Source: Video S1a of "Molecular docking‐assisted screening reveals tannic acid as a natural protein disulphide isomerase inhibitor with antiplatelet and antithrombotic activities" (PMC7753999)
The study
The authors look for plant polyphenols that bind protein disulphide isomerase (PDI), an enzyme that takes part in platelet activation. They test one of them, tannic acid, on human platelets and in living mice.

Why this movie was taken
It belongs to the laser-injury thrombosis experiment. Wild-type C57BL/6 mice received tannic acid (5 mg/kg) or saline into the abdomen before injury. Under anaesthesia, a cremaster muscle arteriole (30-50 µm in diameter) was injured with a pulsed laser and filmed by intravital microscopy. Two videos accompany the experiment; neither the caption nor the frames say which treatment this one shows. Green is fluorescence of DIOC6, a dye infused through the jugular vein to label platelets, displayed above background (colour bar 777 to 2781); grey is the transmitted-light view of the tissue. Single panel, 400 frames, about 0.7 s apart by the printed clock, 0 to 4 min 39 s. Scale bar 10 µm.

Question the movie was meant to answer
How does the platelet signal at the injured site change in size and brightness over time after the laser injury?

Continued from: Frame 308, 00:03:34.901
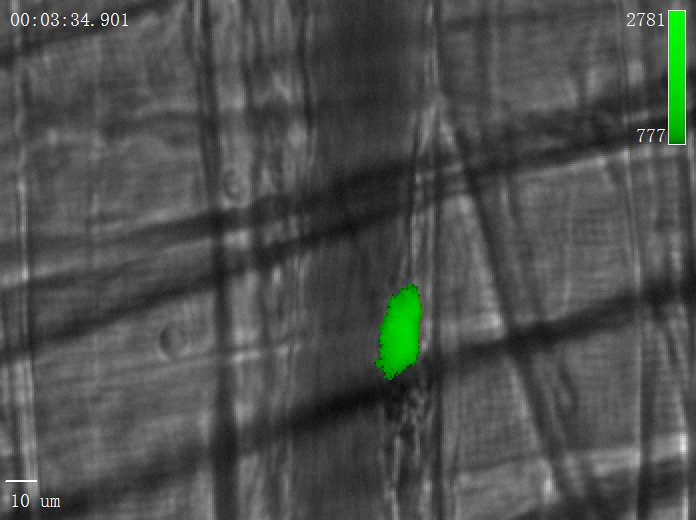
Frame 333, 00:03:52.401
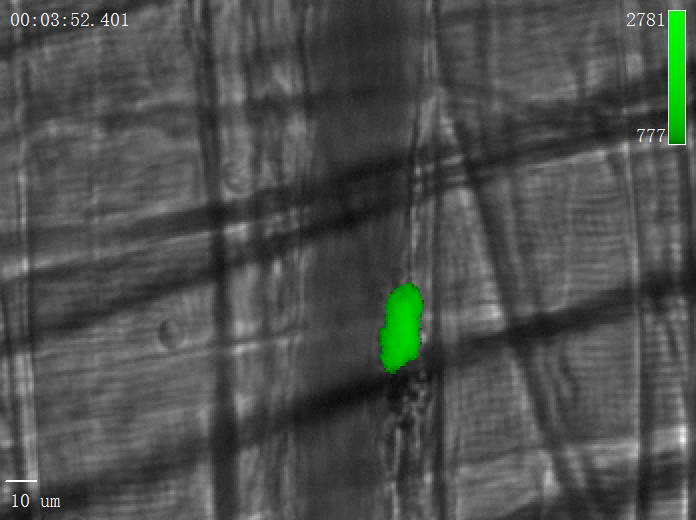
The thrombus is still in near balance, with its platelets anchored to the injured wall and only its two ends being reshaped. The body goes from about 30 by 14 µm to 28 by 13-14 µm, a difference close to the outline's flicker, and the DIOC6-bright core keeps its extent and brightness.

The tail draws out into a short point by 3:37.7, which shrinks by 3:40.5 and has rounded off by 3:44. A few loosely linked platelets probably gathered or were stretched there, then left or were pulled back; no shed fragment is visible.

The opposite end stays tapered until 3:49.6, then looks broad and rounded at 3:52.4, with a shallow notch along the lumen-facing side. Platelets may have joined there, but a tilt of the mass is as likely, because the muscle shifts about 2 µm along the vessel at the same time. One frame cannot show renewed growth. Granular material past the tail and the smeared lumen still suggest sheltered and continuing flow, respectively.

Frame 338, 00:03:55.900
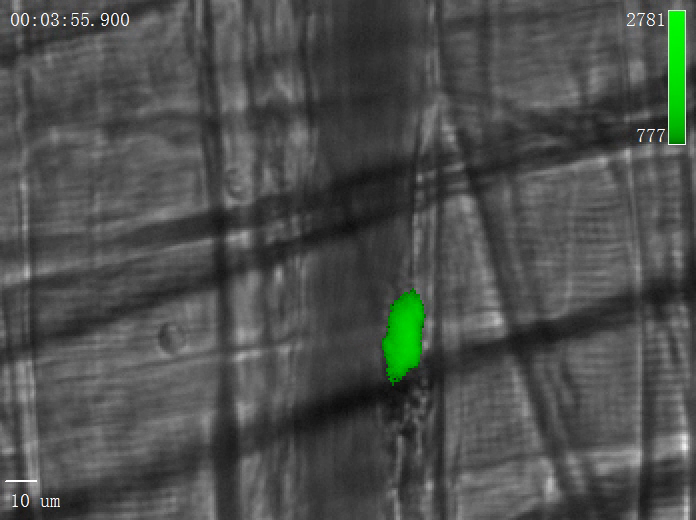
The thrombus remains anchored and close to balance, and the possible renewed growth at the end opposite the tail is not supported. That end keeps its broad, rounded outline until about 3:53.8, then slopes back to a taper over the next second or so. The body still measures about 29 by 13 µm and the DIOC6-bright core is steady, so the rounding was probably a tilt or brief deformation of the mass rather than lasting platelet capture.

The return to a taper coincides with tissue motion: muscle drifts about 1-2 µm toward the tail side, and the thrombus shifts about 2-3 µm the same way. The platelets are probably carried mostly with their wall, and the small excess does not establish sliding. The tail's lumen-side corner ends in a point of about 1 µm, within usual flicker, and no labelled fragment appears beyond it. Granular material lingers there, while the lumen stays smeared, suggesting continuing flow.

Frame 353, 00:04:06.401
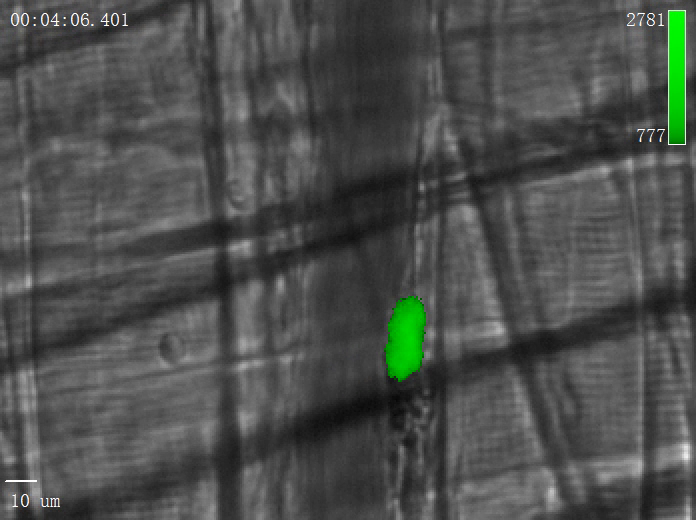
The thrombus remains close to balance, losing or pulling in a few tail platelets while the rest stay anchored to the wall. The tail's small point is gone by 3:58 and does not clearly return over the next 8 s, leaving a blunt end. The body is now about 28 by 12-13 µm, against 30 by 13 µm, and its lumen-facing side is smoother. This fits trimming of loosely linked platelets, but retraction or tilting could look the same, and no fragment is seen leaving. The DIOC6-bright core is steady, so neither renewed capture nor thinning of the stack is evident.

Muscle on both sides of the vessel moves about 3 µm toward the tail side, mostly after 4:03. The thrombus end opposite the tail moves 2-3 µm the same way and its core about 2 µm, so the platelets are probably carried with their wall; the tail tip alone fails to follow because it has shortened. The granular material past the tail rearranges into darker clumps, again suggesting slow blood cells in sheltered flow, while the lumen stays smeared.

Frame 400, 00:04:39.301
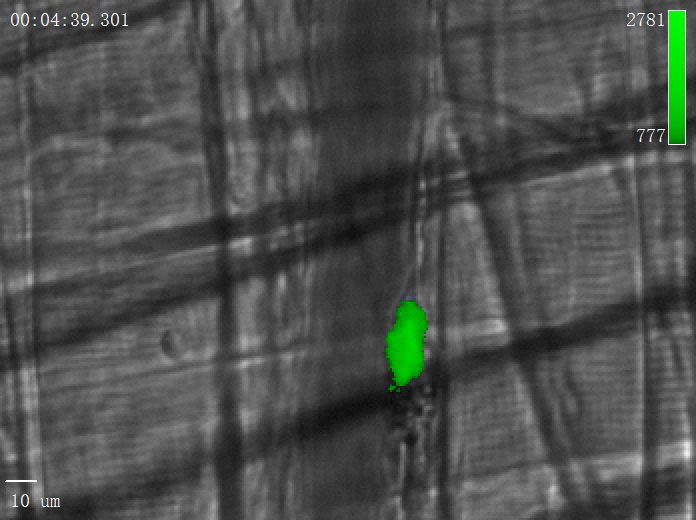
The thrombus ends the movie small but still anchored, after a labelled body travels along its exposed face and leaves. The mass holds near 28 by 13 µm until the body appears at the lumen-side shoulder opposite the tail at 4:22.5. At 4:23.2 it is a dim arm along the lumen-facing side, its free end toward the tail; at 4:23.9 it is at the tail's lumen-side corner; at 4:24.6 it trails about 10 µm beyond the tail; and by 4:25.3 it is gone. Its mean speed is roughly 15 µm/s, slow enough to suggest that it touched the platelets.

The platelet mass has almost the same area before and after, so the body is probably a leukocyte rolling over the thrombus, or a cluster from upstream dragged across it, rather than a large piece peeling off. Its path, from the opposite end to the tail, is the clearest sign that the tail is downstream. In other studies, activated platelets hold leukocytes through P-selectin and PSGL-1, which are unlabelled here. A speck of 1-2 µm at the tail's lumen-side corner recurs until 4:39, so a few platelets may be tethered there.

Overall, platelets accumulated until about 1:14, to nearly 1000 µm², then were lost in steps from tail and rim until about 2:09; later shrinkage is slower and may partly be fading dye. A DIOC6-bright core remains. With treatment unstated, neither tannic acid nor PDI can be credited for this.

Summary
Laser injury turns an arteriole wall that normally repels platelets into one that captures them. In other studies, thrombin, ADP and thromboxane recruit platelets, which αIIbβ3 and fibrinogen link together while flow strips weakly held cells. PDI is needed for this process (PMC5321760). Only DIOC6 signal is visible here.

Small patches on one wall merged within about 5 s. Platelets then accumulated steadily, reaching about 400 µm² at 0:15, 870 µm² (42 by 27 µm) at 0:48 and a peak near 1000 µm² at about 1:14, when a loose tail made the mass 48 µm long. The tail dropped away between about 1:17 and 1:20, the rim followed between 1:23 and 1:29, and smaller losses, some as visible specks shed past the tail, continued to about 2:09 (near 430 µm²). Later shrinkage was slow, to about 270 µm² (28 by 13 µm) at 4:39. The base stayed anchored, and blood appeared to keep flowing. The thrombus therefore grew, partly regressed and persisted, the growth, shrinkage and stabilisation described for other non-occlusive thrombi (PMC13004377), without closing the vessel.

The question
The movie answers this for size and brightness in one injury. The outline peaks at about 1:14 and ends at a little over a quarter of that area. DIOC6 brightness in the core rises from about 1000 counts to about 2300 by 1:02, stays there until about 1:21, and falls to about 1900 by 2:07 and 1400 at 4:39. Total signal above the display floor ends near one eighth of its peak. The floor is fixed, so fading dye also shrinks the outline: measured relative to core brightness, the bright region only halves, and it changes little after about 2:16. The early loss is therefore real shrinkage, while the late decline may be largely bleaching, dye loss or a thinner stack. The second movie of the experiment, also of unlabelled treatment, peaks near 590 µm² at about 25 s and ends near 145 µm², but its display floor is three times higher, so sizes cannot be compared directly. Neither movie alone shows tannic acid's effect.

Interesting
1. A stable base outlasts a rim and tail that are repeatedly lost (0:52 to 0:58, 1:17 to 1:29, 1:55, 2:07). This may reflect a strongly activated core under a loose shell. The pattern is clear, but the cause is only moderately likely. Label P-selectin and fibrin, and block P2Y12, thrombin or myosin to separate shedding from contraction.

2. The tail is probably downstream. A clump drifts away from it at 0:52 to 0:58, specks are shed past it, and a labelled body crosses the thrombus toward it at 4:22 to 4:25. Unlabelled granular material persists and rearranges just past it, and may be slow red cells in sheltered flow, which could favour tail growth. Confidence in direction is high, in sheltering moderate to low: some of the material was present at 0:00, so injured wall may contribute. Label red cells, and track beads at high speed.

3. Two labelled bodies are probably leukocytes. One, about 10 µm across, is beside the tail at 3:34.2 and gone 0.7 s later; another moves along the exposed face to the tail at roughly 15 µm/s from 4:22.5 to 4:24.6, as a rolling cell might, leaving the mass almost unchanged. Confidence is moderate; platelet clusters are possible. Co-label CD45 or Ly6G with CD41, film faster, and block P-selectin to test for rolling.

